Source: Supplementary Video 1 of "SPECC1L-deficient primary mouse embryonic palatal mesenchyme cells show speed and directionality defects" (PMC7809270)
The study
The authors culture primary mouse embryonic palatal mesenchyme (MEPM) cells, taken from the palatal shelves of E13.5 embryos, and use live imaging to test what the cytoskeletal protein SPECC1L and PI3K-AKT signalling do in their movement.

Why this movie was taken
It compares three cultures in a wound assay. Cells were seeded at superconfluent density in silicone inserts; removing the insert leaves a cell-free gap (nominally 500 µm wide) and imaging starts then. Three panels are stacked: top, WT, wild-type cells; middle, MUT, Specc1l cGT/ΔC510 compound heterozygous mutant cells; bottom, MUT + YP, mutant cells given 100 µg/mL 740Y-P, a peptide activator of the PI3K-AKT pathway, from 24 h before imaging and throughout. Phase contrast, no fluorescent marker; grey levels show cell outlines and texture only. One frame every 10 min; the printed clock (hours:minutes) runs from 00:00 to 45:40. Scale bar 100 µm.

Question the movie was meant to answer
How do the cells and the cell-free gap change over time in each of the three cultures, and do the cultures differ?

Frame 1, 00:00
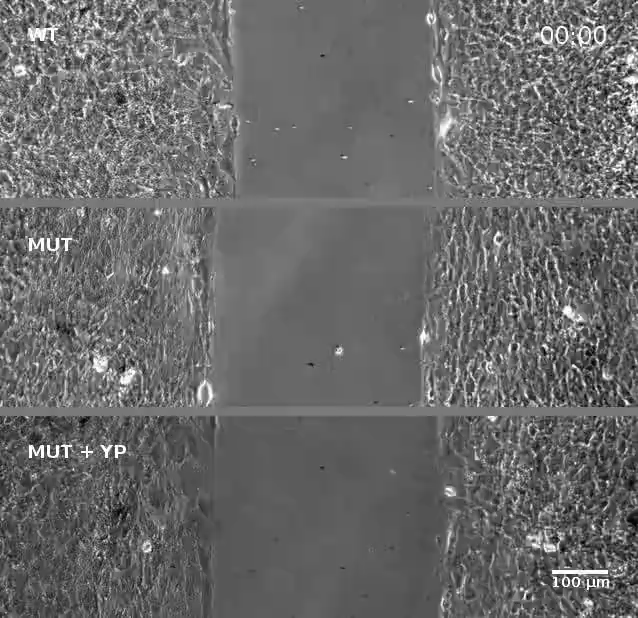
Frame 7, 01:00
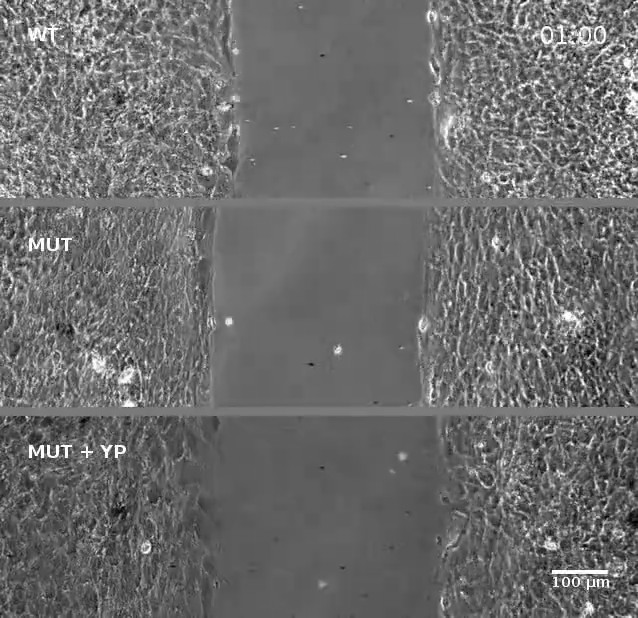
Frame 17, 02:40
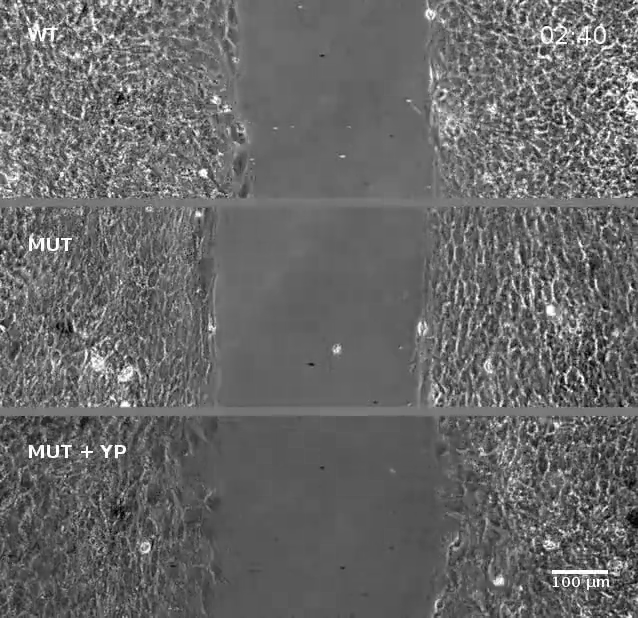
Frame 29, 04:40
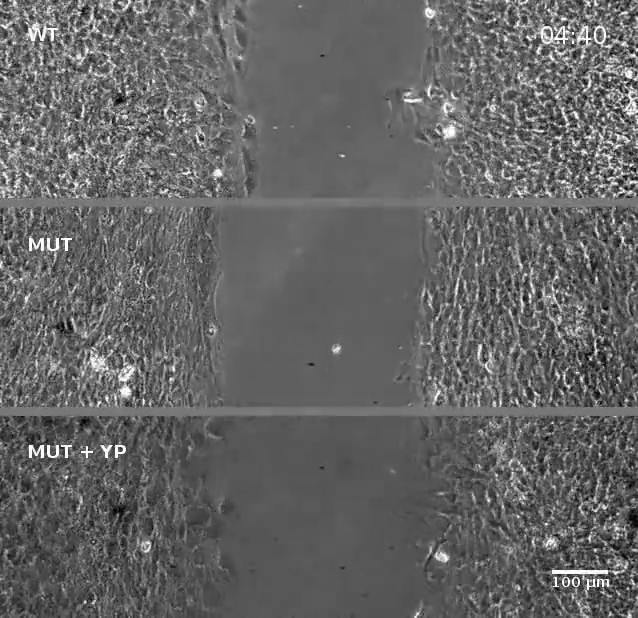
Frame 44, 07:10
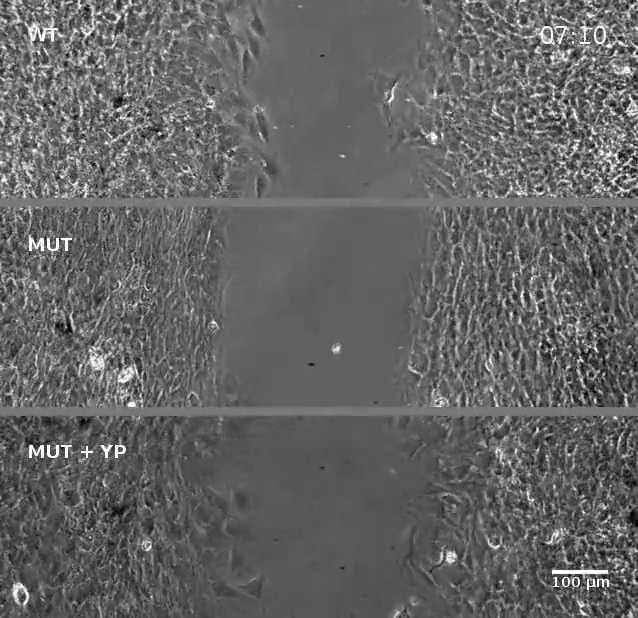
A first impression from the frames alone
Mutant sheet moves sideways: cells advance perpendicular to their own long axis. Close-ups show long cells parallel to the gap many rows deep, not only at the border, and this order persists while the front advances many tens of µm. Isolated mesenchymal cells usually travel along their long axis, so side-on movement is unusual. Inference: the sheet may be pushed by crowding and division behind it, or may creep on thin lateral margins, rather than being pulled by polarised leaders. SPECC1L loss could then uncouple elongation from migration direction. Seeding alignment is an alternative.

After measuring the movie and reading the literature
Aligned mutant front drifts sideways, as wild type does
Mutant palate cells lying along the gap are slowly carried side-on into it near the border only, while they also move along their own length; wild-type cells at their front move side-on at least as often, so this movie does not tie the side-on motion to the mutation.

Two tests that the claim most needs, single-cell axis tracking and fields matched for starting alignment, could not be made from this movie. What follows is image-patch evidence from one field per condition.

The order the reader saw is real. Mutant cells lie along the gap many rows deep in the first frame and still at 36 h, whereas the wild-type sheet is mostly unordered away from its border. The mutant fronts advance about 120-130 µm per side, and aligned cells near the border are carried into the gap.

Two parts fail or narrow. The many aligned rows do not all advance: inward speed is 1-4 µm/h within about 60 µm and near zero beyond 100-220 µm. And mutant patches do not move mainly across their own axis when the window is one cell wide: about 92 of 337 gap-parallel front patches move side-on and 130 of 337 lengthwise. Wider windows, which blend neighbours, give 31 of 55 side-on, so this split depends on the method. Tracks over six hours are more often inward than along the gap, and the first row also drifts along the gap by 7.8 µm. A known shift was recovered, but still regions deep in the sheet show some axis-directed slip too.

The wild-type panel is the key control. Its gap-parallel front patches move side-on at least about as often: 116 of 208 with narrow windows, 25 of 42 with wide ones. The movie therefore gives no sign that SPECC1L loss creates side-on movement. The paper agrees: migrating palatal mesenchyme, "similar to other cell types", holds actin perpendicular to movement, in about 66% of wild-type and 53% of mutant front cells, and its mutant tracks scatter more along the gap.

On mechanism, ridge spacing at the front widens from about 18 to 24-31 µm while deep rows keep theirs. With motionless rear rows this fits spreading from the free margin better than crowding from behind, but growth is not excluded, divisions were not counted and no force was measured. Why the mutant sheet begins aligned (seeding, density or genotype) is unknown; Figure 3d looks alike. The treated mutant's left sheet also begins aligned and loses order at its front.

Fibroblasts moving along a wound edge are known from 3D gaps, and side-on travel of aligned cells from electric fields. What remains is a modest new case. The paper's own 29 fields, scored for axis and velocity by cell and matched for alignment at time zero, would settle it.

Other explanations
1. Pushing by crowding or division behind (about 12%). For: superconfluent seeding, divisions visible. Against: rows beyond 100-220 µm do not advance; spacing widens toward the front. Distributed growth also gives velocity rising toward the front, so not excluded; division was not counted.

2. SPECC1L loss uncouples elongation from migration direction (about 8%). For: mutant stays gap-aligned while WT and MUT+YP fronts fan out. Against: WT gap-parallel patches go side-on at least as often; S2 points the other way. A slow mutant may just reorient later.

3. Alignment from seeding, density or genotype before imaging. This is the origin assumed in the best explanation; which of the three is untested. MUT+YP left sheet also starts aligned (0.30-0.65) and only its front zone loses order (0.65 to 0.20 by frame 44; deeper stays about 0.3-0.4); its right sheet starts less aligned (about 0.3). Fig. 3d, mutant 0 h, also looks gap-parallel, Fig. 3a rounder (by eye).

4. Measurement effect on the lateral/along-axis split (about 20%). Texture is elongated, windows change the answer (checks vs 20) and slip exists in still regions. Net front advance and alignment are not affected.

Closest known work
Nearest: PMC7809270 (source, opened). Same cells and assay; actin perpendicular to migration at WT and mutant fronts (S2), mutant scatter along the gap (Fig. 4). Left as new: alignment present at time zero many rows deep, and a patch-level axis-versus-velocity measurement with depth, in one field per condition.

PMC4799373 (opened at passages): fibroblasts around 3D gaps migrate tangentially both ways along the edge with uncorrelated neighbours, distal cells move radially. Differs: 3D matrix; here distal cells hardly advance.

PMC12193095 (opened at passages): model and cited data of elongated cells travelling with long axes perpendicular to an electric field, with nematic order. Differs: galvanotaxis.

PMC3194834 (opened, only abstract passages returned): Cx43-null fibroblasts misalign stress fibres at the wound edge.

PMC6050267 (not opened, abstract only): keratocyte stress fibres almost perpendicular to migration.

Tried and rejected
Global drift: negligible. 32-px displacement maps: mean flow only. Wide-window 4-h tracks: mostly side-on, kept as a contrary result because neighbours are averaged. Narrow windows with rigid-shift control. Persistence correlation: low in both directions at the mutant front, so dropped as evidence for steady drift versus shuffling. My earlier statements that along-axis motion mostly cancels and that WT moves side-on twice as often are withdrawn: the first row has net along-gap drift, and the twofold difference appears only with narrow windows. Video 2 test: first run printed nothing, second lacked power. Gap segmentation fails after closure in WT and MUT+YP. Frame-difference jump at 121-122 skipped in movement measurements.

